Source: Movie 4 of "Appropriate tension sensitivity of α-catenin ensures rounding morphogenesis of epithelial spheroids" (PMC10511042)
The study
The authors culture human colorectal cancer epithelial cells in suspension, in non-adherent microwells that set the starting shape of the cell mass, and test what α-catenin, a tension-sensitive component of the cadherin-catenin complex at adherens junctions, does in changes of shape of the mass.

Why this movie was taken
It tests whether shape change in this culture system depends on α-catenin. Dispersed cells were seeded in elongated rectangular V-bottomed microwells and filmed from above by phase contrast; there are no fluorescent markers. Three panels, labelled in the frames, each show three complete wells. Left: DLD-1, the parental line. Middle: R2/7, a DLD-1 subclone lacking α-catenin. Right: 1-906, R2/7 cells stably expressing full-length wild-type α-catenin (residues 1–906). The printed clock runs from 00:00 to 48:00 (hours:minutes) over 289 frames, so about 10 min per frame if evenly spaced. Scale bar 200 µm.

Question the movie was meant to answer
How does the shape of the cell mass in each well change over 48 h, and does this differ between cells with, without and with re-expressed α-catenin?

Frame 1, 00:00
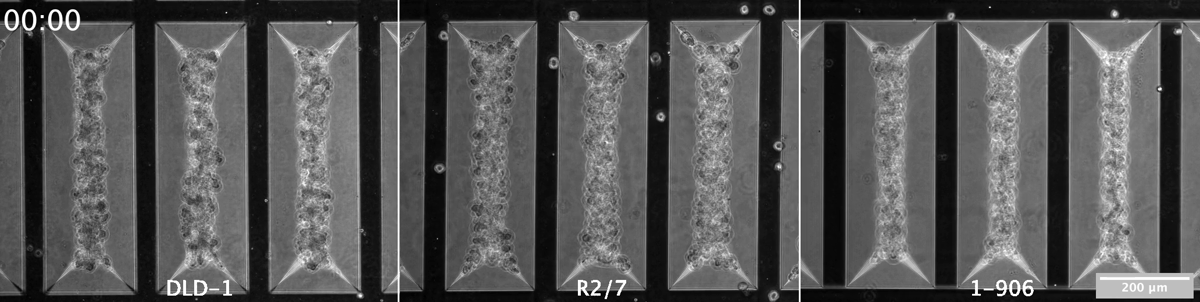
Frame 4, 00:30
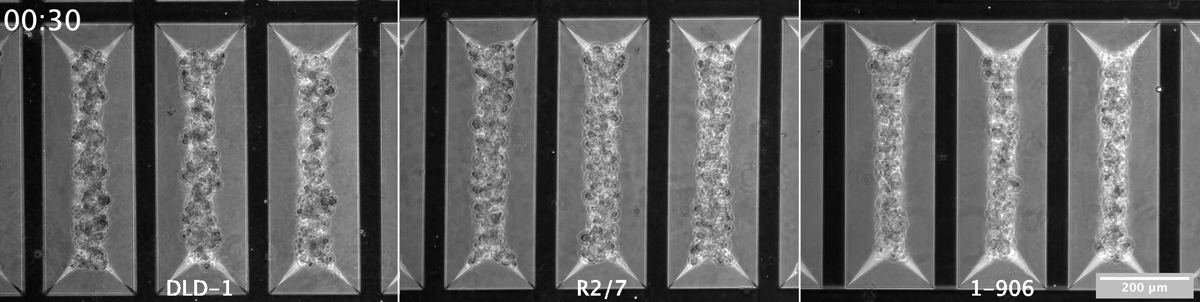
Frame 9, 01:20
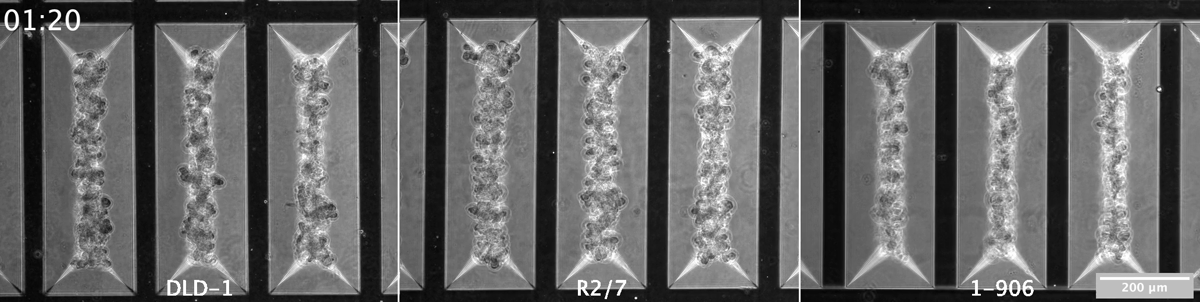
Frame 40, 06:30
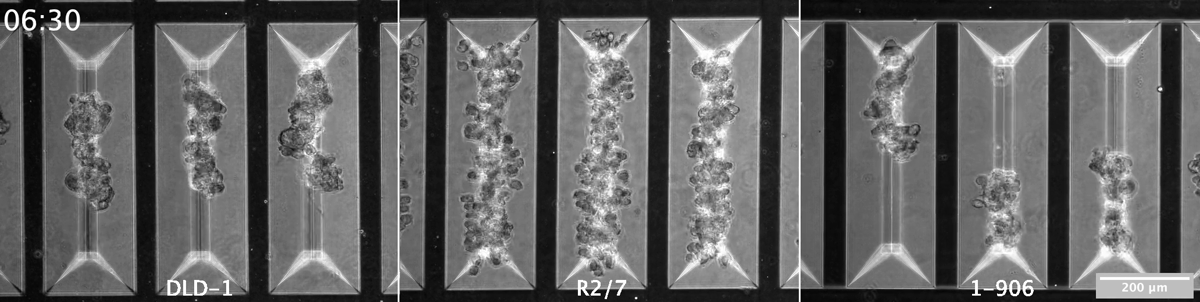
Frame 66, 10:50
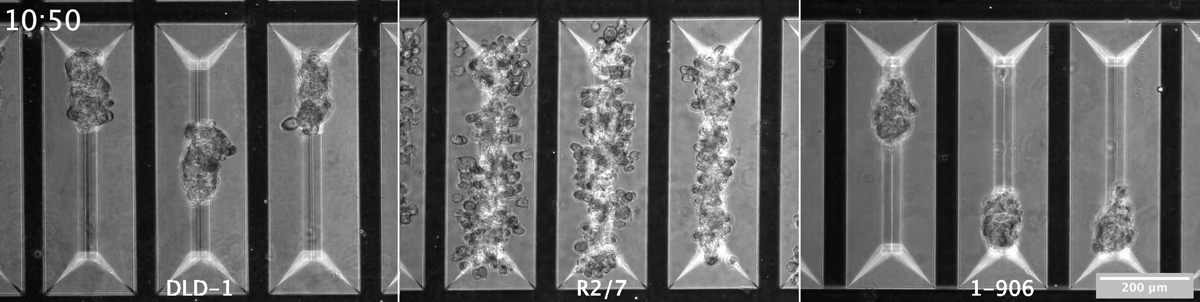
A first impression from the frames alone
Each strip with α-catenin collapses into one main body instead of breaking into a row of spheroids. Seen: strips about 500 µm long, several times longer than wide, and already beaded and notched by 01:20, each end as one main mass. A narrow bridge in the right DLD-1 strip thickens and draws its two clumps together instead of snapping; only small fragments are left behind. Established: a liquid-like thread this slender, with tension only at its surface, tends to pinch into several drops. Inference: length-wise contraction carried through the bulk, or a stiff, solid-like tissue, outruns pinch-off. Folding and buckling of strips at about 04:00-04:30 fits this. The notes describe shortening but not the missing break-up.

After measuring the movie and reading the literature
Cell strips usually gather into one ball
Thirteen of 14 filmed strips of cells with normal α-catenin (6 of 6 here, 7 of 8 in the same paper's Movie 3) gathered into one main ball and one split into two lasting balls; the strips are too short for a row of drops to be expected, so this does not show that the tissue is solid or pulls along its length.

The first reader saw that strips of cells with α-catenin end as one ball and argued that a liquid thread should have broken into several. The tests this needs (cutting, longer troughs, tension and viscosity) do not exist in these data, so the mechanical cause is untested.

The end state is real here. All six DLD-1 and 1-906 strips, about 500 µm long and 74-86 µm wide, shorten to under 200 µm by 12:20 and form one main body; one leaves a fragment of about a tenth of its projected area. The bridge in the right DLD-1 well is real, but does not visibly thicken. Two clumps lie about 40-55 µm apart at frames 44-47 and are together at frame 48.

The generalisation is weaker than claimed. In Movie 3, same cells and 3:1 wells, seven of eight strips form one main ball. The fifth opens a gap at about 02:40 and ends as two unequal spheroids, roughly 80 and 130 µm across by eye, still separate at 48 h. At that rate, no split in six wells is unremarkable.

The physical inference does not hold (my reasoning, not a measurement). A strip six widths long holds about two of the shortest unstable wavelengths, so one or two drops would be expected, not a row. An idealised viscous free thread also shortens faster than it necks. One ball cannot prove bulk contraction or solidity; nor does it exclude them.

The paper's other movies bear on two alternatives. With myosin II inhibited, all three WT and three 3RE strips in Movie 7 still form one body, and the authors report little effect; myosin-driven pulling is unlikely if the drug worked. Actin drugs block collapse in six of six strips.

The better account is the authors': confocal views show strips made of parts that swing about hinges, touch and fuse. Swinging lumps and one abrupt joining here look the same, but I did not track cells, and smooth retraction could dominate in some wells. Width barely rises as length halves, then grows later; compaction and upward piling cannot be told apart from above.

The paper shows the single-ball outcome (Figs 2 and S3) and folding. What I read does not mention break-up or the split well. Rod microtissues of other cells are known to contract in length. I score this as ordinary: outcome and proposed mechanism are in the source, the liquid-thread argument fails, and one split strip is all that is left. Counting bodies per well in all 36 strips behind the 3:1 curve of Fig. 2, and using longer troughs, would settle how often strips split.

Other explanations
1. Passive viscous-liquid retraction by surface tension. For: predicts one body at this length. Against: visible swinging and one abrupt joining. Not excluded as the main cause in some wells. About 0.2.
2. Myosin-driven length-wise contraction through the bulk. Against: collapse intact in 6/6 strips under myosin II inhibition and the paper reports normal rounding. For: drug potency under imaging was not shown, and other myosins remain. About 0.08.
3. Stiff, solid-like strip outrunning pinch-off. For: bending. Against: lumps fuse, shape is lost, and one of eight Movie 3 strips splits. No recoil data, so not excluded. About 0.07.
4. Segmentation artefact: excluded for the body count; raw frames show it.
5. Sampling: at 1 split in 8, no split in 6 would occur about 45% of the time (my arithmetic), so 6/6 is no evidence for a rule.

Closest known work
Nearest: PMC10511042 (source, opened): same strips, single-ball end state and folding/fusion mechanism. Left over: it does not discuss break-up or the one split strip.
PMC6308197 (opened in passages): gingiva and periodontal-ligament cell rods in non-adhesive agarose contract in length within hours; it cites Dean et al. 2007 for fibroblast and H35 rods (Dean not opened). Same: rods shorten along their length. Differs: other cell types, no α-catenin, no count of pieces in the passages read.
PMC7387529 (abstract only): spheroid fusion beyond the liquid-drop model; related, not strips.
Searches for cell-strand break-up and viscous filament retraction returned no direct test in their lists; this is not proof that none exists.

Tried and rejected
A first background-difference segmentation gave false end components from bright trough ridges; replaced by a stricter one, which clips the outermost ends. Its automatic neck width (about 11 µm at frame 31 in the right DLD-1 well) was rejected: it is probably ridge-related, and the method misses the visible neck at frames 44-47 because the halo fills it; the dark-tissue gap was used instead. That gap measure also breaks one clump into pieces at some frames. Axisymmetric volume estimates fell by roughly 40-50% but were not used, because height is unseen. Kymographs were too disrupted by swinging to tell uniform shortening from end retraction. Texture sizing of the Movie 3 bodies was patchy; sizes there are by eye.

